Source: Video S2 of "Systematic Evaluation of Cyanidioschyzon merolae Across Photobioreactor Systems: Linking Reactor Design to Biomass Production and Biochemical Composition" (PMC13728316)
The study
The authors compare the cultivation of microalgae in several photobioreactor types and in microfluidic chambers, and analyse the biomass obtained.

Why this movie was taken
It is part of the single-cell description of the strains. It shows Galdieria javensis 074G, a unicellular, thermoacidophilic red microalga with a thick cell wall, in a PDMS chamber made for single-layer growth (1.72 µm high). Cells are kept at 42 °C under continuous white light (30 µE) and ambient CO2, with 2xGS modified Allen medium perfused at 200 nL/min. Each frame overlays phase contrast (grey) and fluorescence (red; excitation 514/30 nm, emission 561 and 629/56 nm). No stain is described, so the red is probably the cells' own pigments, but the paper does not say. Single panel, one image per hour, clock printed from 0 to 216 h. Scale bar 2 µm according to the video legend (the legend of the matching figure gives 3 µm for its images).

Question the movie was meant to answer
How do G. javensis cells grow and divide over time in the chamber, and what shape do they have?

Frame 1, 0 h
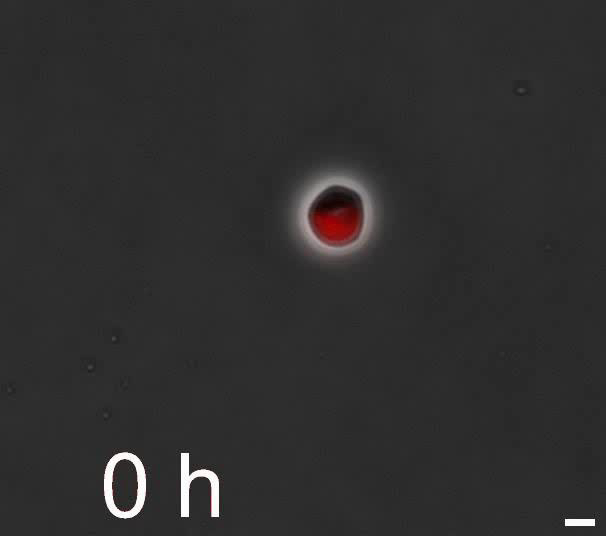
Galdieria javensis lives as single, non-motile cells in hot, acidic habitats. A thick wall encloses the nucleus, a vacuole and a plastid that captures light with chlorophyll a and phycobilisomes. In other studies, Galdieria does not pinch in two. A mother cell enlarges, its plastid and nucleus divide repeatedly, and the protoplast splits into several endospores, often 4 to 32, which are freed when the old wall ruptures. Here, light and CO2 should power carbon fixation while perfusion renews the medium, so the movie can show how long one cell grows before dividing, how many daughters it makes and what shape they take.

At 0 h there is one undivided, isolated cell, nearly round with slightly flattened sides, about 4 µm across by the 2 µm bar (nearer 6 µm if the bar is 3 µm). Either width exceeds the chamber height, so the roof probably flattens it somewhat. The fluorescence fills roughly two thirds of the cell from one side, as expected for a large plastid; the emission band suits phycocyanin better than chlorophyll. The dark remainder probably holds cytoplasm, nucleus or vacuole. No internal partitions are visible, so the cell is most likely in its growth phase, although one image cannot show that it is growing.

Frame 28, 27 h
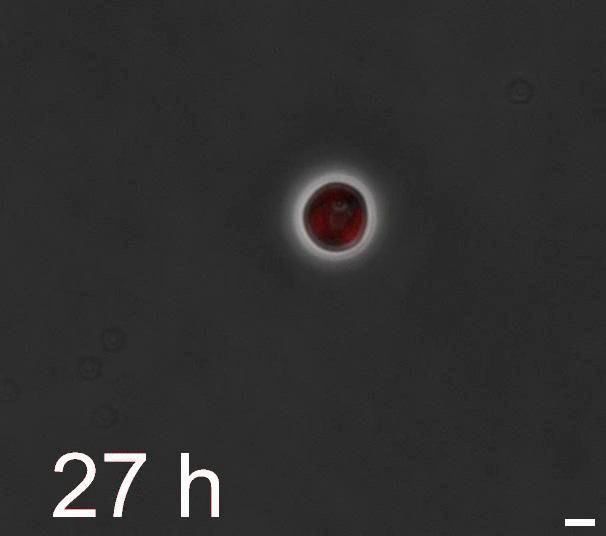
The cell is still in its growth phase: after 27 h it remains a single undivided unit, with its outlined area up by roughly 30% and its angular contour closer to circular. Carbon fixation is probably supplying new protoplast while turgor stretches a wall being loosened and rebuilt. Growth ran smoothly through a focus shift at about 16 h, so the gain is unlikely to come from focus.

Inside, the plastid turns within a wall that stays put. The pigment-poor sector swung through roughly a right angle in the first 7 h while the cell's flattened sides kept their orientation, so the contents moved rather than the whole cell spinning in the plane. The sector then shrank, reappeared in other places until about 17 h, and by 18 h pigment fluorescence reached nearly across the cell, probably because the plastid was spreading into lobes around the periphery. Average fluorescence halved and the cell's summed signal fell by about a third, so dilution by growth is not the whole cause. The phycobilisomes may be being reduced in the light. Bleaching or defocus could contribute, although *C. merolae* filmed the same way did not dim over its first 27 h. The small granule and faint internal texture at 27 h do not form partitions, so endospore formation is not yet evident.

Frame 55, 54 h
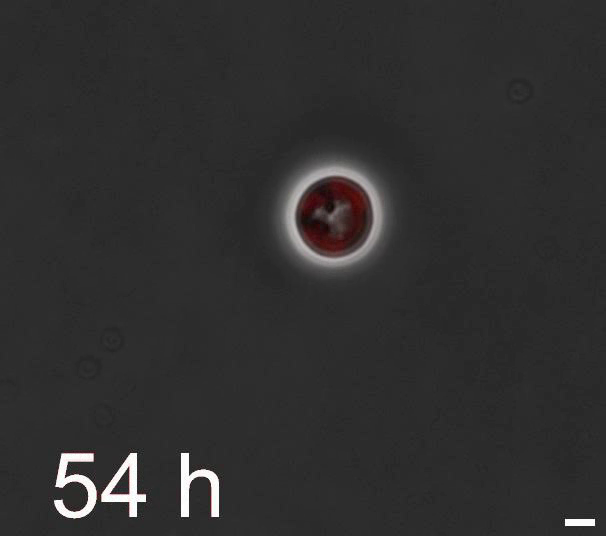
The cell is still enlarging rather than dividing: its outlined area rose by nearly another 40%, to about 1.8 times the starting area. Width barely changed until about 32 h, then increased fairly steadily to around 5.3 µm by the 2 µm bar (8 µm if it is 3 µm). The contour stayed round and unpinched, consistent with a wall yielding fairly evenly around the cell as new protoplast is made. How much volume was gained depends on how far the roof flattens the cell.

The photosynthetic machinery reached a low point and began to recover. Average pigment fluorescence fell to about a third of its starting value by 36–50 h, then turned upward from about 51 h, perhaps as the cell finished adjusting to the light and resumed making phycobilisomes.

The interior became more compartmented. From about 45 h a pale centre grew clearer, and by 50–54 h it had irregular arms, with pigment mostly around the periphery, dark pigment-poor patches to one side and a small dark granule at its edge. The plastid is probably a lobed, wall-hugging layer around a vacuole or cytoplasm. The arms could instead mark plastid division or early cleavage, but none forms a continuous partition, so no endospores can be counted yet.

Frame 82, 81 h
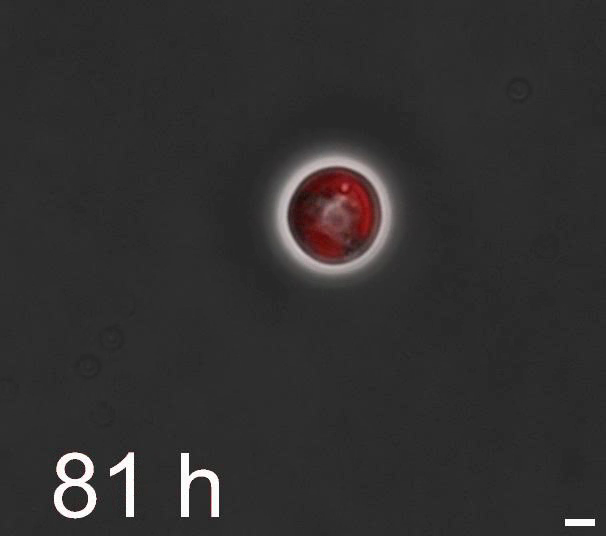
The cell is still growing without dividing, and it is building up its photosynthetic machinery as well as its size. Outlined area rose steadily by just over 40%, to about 2.6 times the starting value, with a diameter near 6.4 µm by the 2 µm bar (almost 10 µm by the other). That means roughly 2.6-fold more volume if cell height stayed fixed, or nearer fourfold if it grew equally in every direction. Such growth without pinching fits a mother cell gathering material for several endospores.

Pigment fluorescence per area nearly doubled, rising to about 60 h, holding level for some hours and climbing again from about 68 h, mainly in peripheral lobes around a pale centre. Summed over the cell it rose about 2.6-fold, well ahead of area. The plastid is probably expanding and making phycobilisomes, although less efficient energy transfer to photosynthesis or a thicker cell could also brighten it.

A small refractile granule moved from beside the pale centre to the periphery by about 67 h, switching from dark to bright on the way, probably as it changed depth. A similar granule appeared at another edge by 81 h. It may be a vacuolar or storage body carried by movement of the contents. No partitions are visible.

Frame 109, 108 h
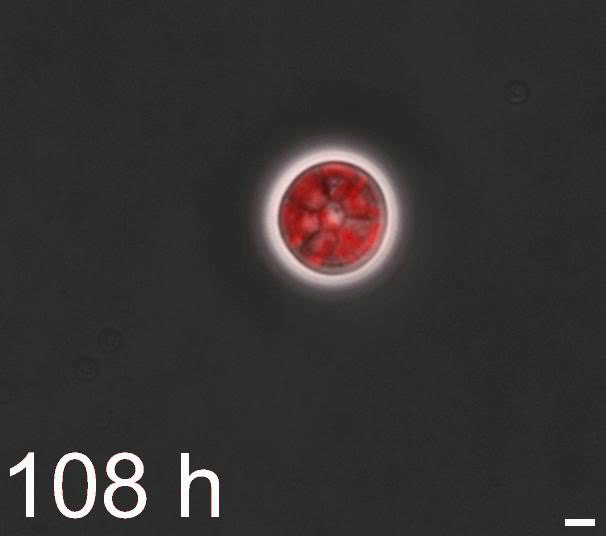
The cell has switched from growth to division: its protoplast is being cut into endospores inside the intact mother wall, apparently by successive rounds. One pale centre within peripheral plastid lobes persisted until about 93 h. Two main pale zones stood apart at 94–95 h, about four alternated with pigmented zones at 99 h, and by 104 h thin boundaries met around a central unit. These steps suggest doublings roughly five hours apart, though one focal plane cannot prove it. In *G. sulphuraria*, each nuclear division is followed by plastid and protoplast fission (PMC8301940); nuclei are unseen here.

The contents reshuffled from hour to hour between about 91 and 103 h, then held still as the boundaries sharpened to 108 h. Daughter membranes, perhaps with the first wall material, have probably fixed the compartments in place.

About six or seven wedges surround the centre. Eight or more endospores are plausible, but some may lie above or below focus. Pigment reaches nearly every compartment, so each daughter probably inherits a plastid.

The mother outline stayed round while its area rose another 35%, to about 3.5 times the start. Expansion slowed from about 1.3% to 0.9% per hour as cleavage proceeded. Partitions appearing this late make the arms at 54 h unlikely to have been cleavage.

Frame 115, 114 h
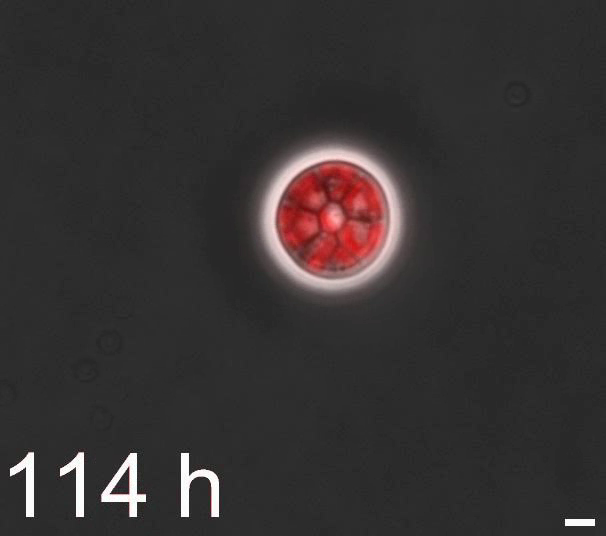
The mother cell is completing the separation of its endospores rather than starting another visible round of cleavage, and it swells faster as it does so. The compartments keep the layout they had at 108 h, but their boundaries gradually become darker and more continuous, most clearly around the central unit, now a closed polygon. Daughter membranes have probably sealed, and new walls being laid down between them would increase the phase contrast, although slightly better focus could contribute. Small dark spots where boundaries meet the mother wall may be gaps opening as daughters round up, or granules left between them.

About seven wedges now surround one centre, so eight endospores is the best count in this plane. If the mother is still fairly spherical, layers above and below could raise the total. The centre also shows clearer pigment fluorescence, supporting plastid inheritance by that daughter too.

The outline grew about 8% in area in six hours, quickening from about 0.9% per hour during cleavage to about 1.5% per hour. Water uptake by the packed daughters or a loosening mother wall could explain this; the movie reports neither directly. The mother wall remains round and unbroken, so no daughter has been released.

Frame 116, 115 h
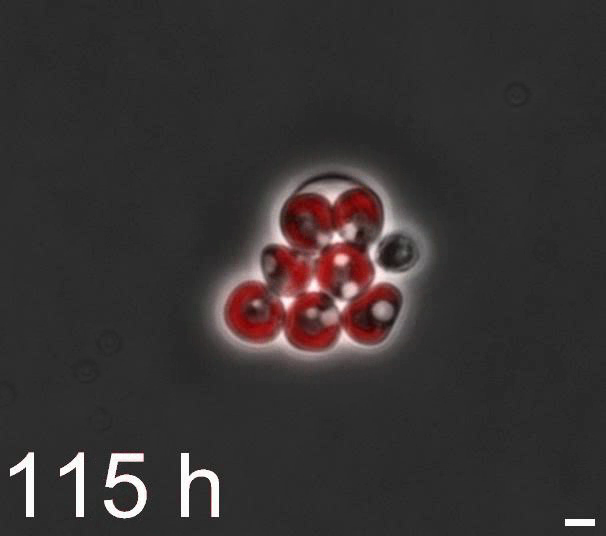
The mother cell has burst and released its endospores within the hour between images, after many hours of cleavage. Other work attributes endospore release to mother-wall rupture; wall-digesting enzymes and pressure from the packed daughters are probably responsible here. Two daughters still sit under a thin, nearly empty arc of old wall, and the rest have spilled out on the opposite side.

Seven daughters carry pigment, with ring- or cup-shaped plastids beside pale, probably vacuolar, zones. The wedges have mostly rounded up, though some stay angular or dented. They are about 4 µm wide by the 2 µm bar, roughly the starting cell's size. Together they cover clearly more area than the mother did, so she was deeper than they are.

An eighth, smaller body lacks visible pigment. It may be a failed daughter or residual cytoplasm, so my inference that every daughter inherited a plastid now looks uncertain; the centre's glow at 114 h could have come from plastids above or below.

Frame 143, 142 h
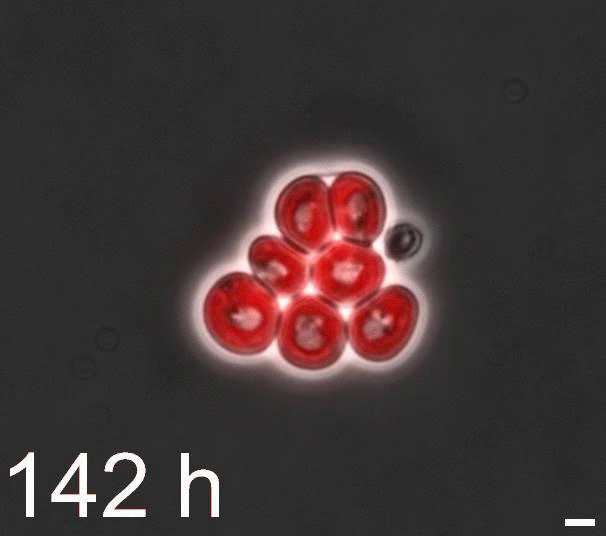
The seven pigmented endospores have each started their own growth phase, most gaining roughly 30–60% in outlined area in 27 h without internal partitions. Fixed carbon is probably going into new protoplast while their young walls yield to turgor. The largest reaches about 5.2 µm by the 2 µm bar, whereas the small indented one remains the smallest, perhaps because it inherited less material.

Their interiors are reorganising too. Scattered pale patches give way to one central pale zone by about 128–133 h in most daughters, with pigment nearly encircling it. Plastids are probably spreading around the cell periphery, and average fluorescence roughly doubles, consistent with new phycobilisomes.

The eighth body stays about 2.5 µm wide, without growth or visible pigment, which favours a failed daughter or residual cytoplasm over a viable endospore. The two daughters under the mother-wall remnant fill its empty space and flatten against each other. The clutch stays together, so growth has turned contacts into flattened faces; the rounded shape now depends partly on crowding.

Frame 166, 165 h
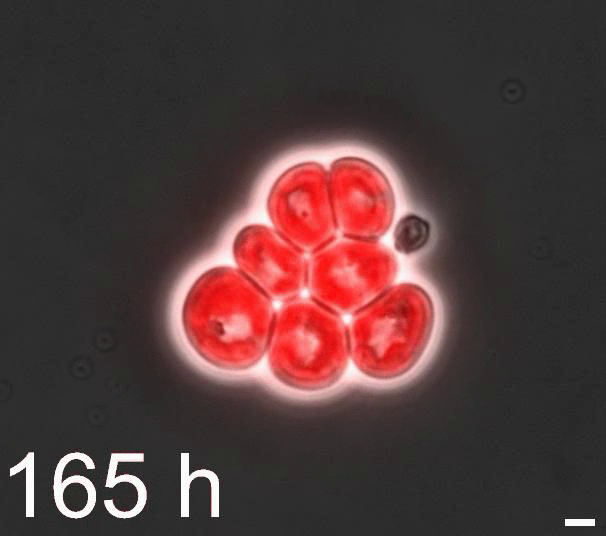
The seven daughters are still growing without dividing. Each has gained roughly 40–55% in outlined area in 23 h, and the largest is now about 6.5 µm across by the 2 µm bar. The mother cell reached that width before it showed any cleavage, so the absence of partitions fits another long growth phase. The smallest daughter keeps pace proportionally, so its size probably reflects a poor start rather than slow growth.

Pigment fluorescence brightens steadily, by about 45% on average, probably from continued phycobilisome production in expanding plastids; thicker cells or a change in energy transfer could contribute. By 165 h more than a quarter of the signal is at the display limit, so the true rise is probably larger. Pale centres persist, and small dark granules shift within several daughters, resembling the mother's possible vacuolar or storage body.

Growth closes the gaps between daughters, making the central one polygonal while exposed faces stay rounded. The mother-wall remnant gradually stops bridging the upper pair and is lost from view by about 150 h; it may have torn or been pressed flat. The pigment-free body is pushed outward without growing.

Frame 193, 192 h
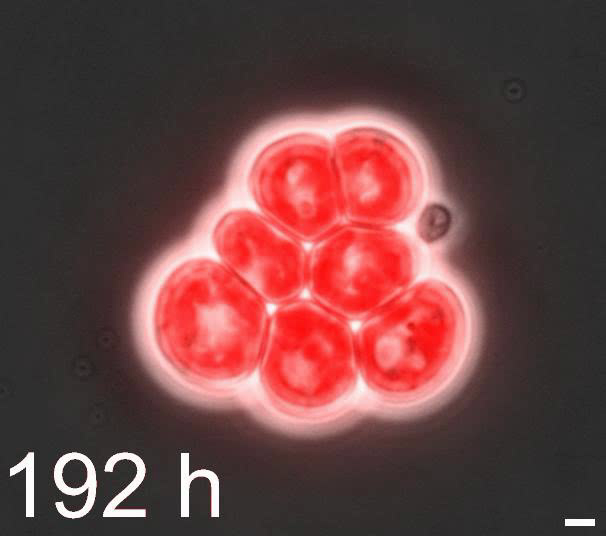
The seven daughters are still building up before another division: most gain roughly 45–70% in outlined area in 27 h, at a fairly even pace and without continuous partitions. The largest reaches about 7.9 µm by the 2 µm bar, wider than the mother when cleavage was visible, so in-plane width alone does not trigger division. Flatter daughters may still hold less volume, or they may need longer to copy nuclei and plastids. The smallest keeps pace again.

The two large lower outer daughters now show several pale patches, faintly recalling the mother's interior just before cleavage. This could be early plastid and vacuole partitioning, but similar patches came and went in the smallest daughter, so it is not yet evidence of division. Pigment still fills every daughter, although near-saturated signal hides any further rise.

The neighbours keep their places and flattened contacts as the clutch expands. A broader phase halo suggests cells are also thickening, though focus may contribute. The pigment-free body does not grow.

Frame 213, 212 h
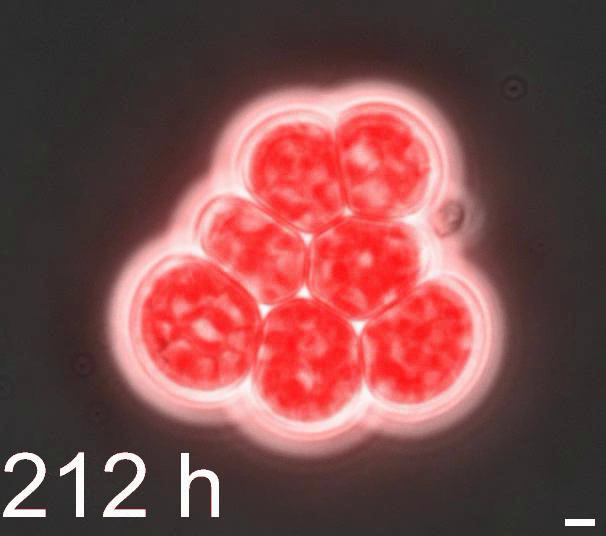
The seven daughters move from growth into another round of multiple division, nearly together. In each, the large pale centre gives way to many small pale patches within a mosaic of pigment, as in the mother shortly before cleavage. Plastids are probably dividing and vacuoles fragmenting, with unseen nuclear divisions.

The largest lower outer daughter changes first, by about 195–202 h; the upper pair and the smallest change last, by 205–209 h. Each interior first reshuffles from hour to hour. In the largest the mosaic then holds its layout from about 206 h, and in the central daughter from about 210 h. The founder's contents also went still once boundaries appeared, so the largest has probably been cleaved into endospores for some hours. Its angular units support this, although their boundaries are too incomplete to count. The central daughter settles before two larger neighbours, so size alone does not set the order. The finer mosaic may mean more daughters than the mother made, or only a more dissected plastid.

In-plane growth keeps close to its earlier pace, averaging roughly 30% in area and most in the lower middle daughter. Bright rims widen around exposed faces; thickening cells or protoplasts drawing back from walls could explain this, though phase halo confuses the edge.

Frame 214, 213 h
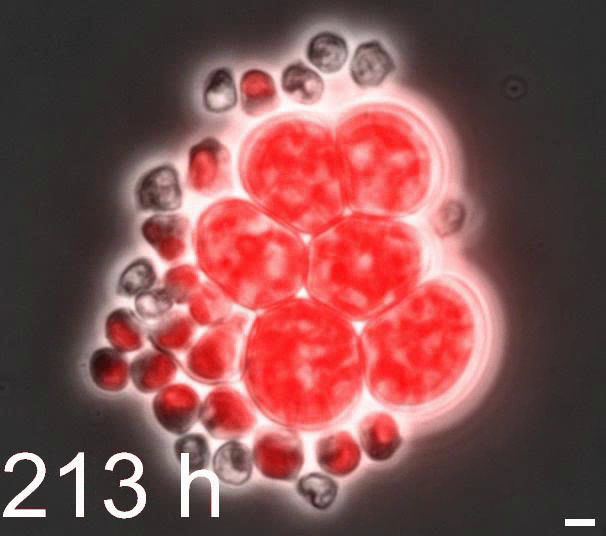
The largest lower outer daughter has burst, releasing about 25 visible bodies within one hour, some 98 h after its own release and about 7 h after its interior stopped rearranging. It had therefore been cut into endospores well before the wall broke; stacked layers and bright pigment probably hid most boundaries. About 15 bodies carry clear plastid fluorescence, beside darker pigment-poor cytoplasm or vacuole. A thin fold, probably torn mother wall, curves around one or two offspring. At roughly 2.5–3.4 µm by the 2 µm bar, they are smaller than the first brood, consistent with more rounds of division in a larger mother.

About ten bodies have little or no pigment and may be failed daughters, residual cytoplasm or endospores damaged during release.

The six neighbours remain unreleased. Those nearest the rupture bulge into the vacated space, spread in-plane and lose their bright rims, while far faces keep theirs. The large cell had probably been propping up the flexible roof, and its collapse flattened them and helped scatter the brood. Rapid growth or protoplast retraction is less likely.

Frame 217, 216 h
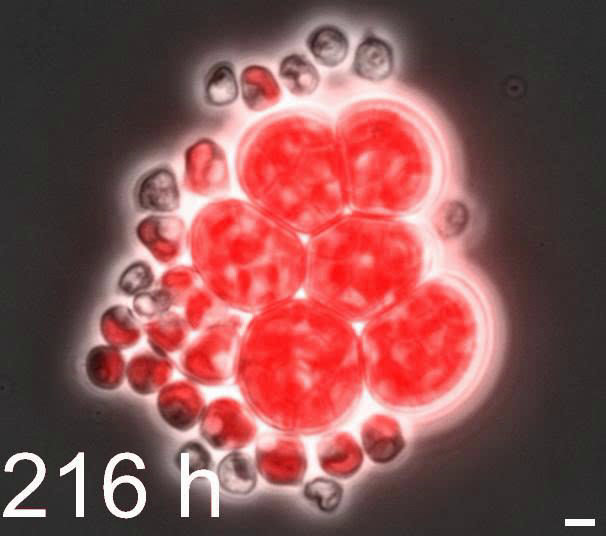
The newly freed endospores settle into individual cells, while most of their six unreleased aunts appear to be at or near cleavage; none bursts before the movie ends. Within an hour many pigmented endospores show a sharper band- or cup-shaped plastid beside a pale, probably vacuolar, zone. Plastids and vacuoles may be rearranging after release, though rolling, settling or focus could contribute. Three hours is too short to show clear growth. The pigment-poor bodies do not gain pigment, so they are probably not endospores just slow to build phycobilisomes.

The aunts are at different stages. The central cell keeps the fixed mosaic it has held since about 210 h, and the two lower cells and the upper pair are now nearly as still, as expected once compartments are sealed. Thin lines, probably daughter boundaries, cross the upper pair's left cell, but they are too incomplete to count. The smallest, middle-left cell still reshuffles every hour, so its faint lines are probably not finished partitions.

Overall, the movie supports multiple fission: release at 115 h of filming and then 98 h after birth, with growth in rounded cells, flattened where they touch, followed by roughly 7–10 h with fixed compartments and an abrupt release of about eight bodies from the first mother and 25 from the second.

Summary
*Galdieria javensis* grows for days as an undivided walled cell, then splits its protoplast into many endospores and bursts the mother wall. The founder, about 4 µm wide by the 2 µm bar, enlarged to about 3.5 times its starting area by 108 h, while its plastid spread into peripheral lobes around a pale, probably vacuolar, centre. Pigment fluorescence first fell to about a third, then recovered from about 51 h. The pale centre broke up at 94–99 h, boundaries appeared and the contents went still at 103–105 h, swelling quickened after about 109 h, and between 114 and 115 h the cell released seven pigmented daughters and one smaller pigment-free body.

The daughters rounded up, grew and brightened, probably by fixing carbon and making phycobilisomes, and flattened where they touched. Between about 195 and 209 h their interiors became fine mosaics. The largest, its mosaic fixed from about 206 h, burst between 212 and 213 h, freeing about 25 bodies, some 15 clearly pigmented. Its six siblings were still unreleased at 216 h, most with nearly fixed interiors and some with faint partitions. Plastid and nuclear divisions are inferred; no nuclei were labelled.

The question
The movie answers the question clearly for the mode of division and partly for timing and shape. Cells enlarge without pinching (0–81 h), cleave internally (94–108 h) and release many daughters abruptly (115 and 213 h). One full interval between releases was seen, about 98 h; the founder's 115 h is incomplete because its birth was not filmed. Release followed the fixing of compartments by about 10 h in the founder and 7 h in its daughter. Free cells are nearly round, newborns can be angular or dented, and crowded cells have flattened contacts (192 h). Three-dimensional shape stays unknown: the chamber may flatten cells, the two scale bars disagree, and stacked endospores may have hidden daughters. One lineage cannot give typical growth rates.

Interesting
1. Both releases included bodies with little or no pigment: one of eight, then about ten of 25. They may be residual cytoplasm, failed daughters or endospores without plastids. Their presence is well supported; their identity is not. DNA, membrane and viability stains, with longer tracking, could separate these options.

2. The second mother was wider and produced more, smaller bodies. Size may set the number of divisions, as in *Chlamydomonas* (PMC4841777) and as reported for related red algae (PMC8301940). Confidence is low: there are only two mothers, and their depth is unknown. Measuring volume and nuclear number by 3D imaging in many mothers, and changing size with light, would test it.

3. The siblings entered the mosaic state within about 14 h under continuous light, with the largest first and the smallest among the last. Yet the central cell's interior became fixed before those of two larger neighbours, so a size threshold alone does not explain the order; an inherited timer or local signalling could contribute. The near-synchrony is clear in this clutch; its cause is not. Comparing separated siblings with touching ones and unrelated neighbours would help.

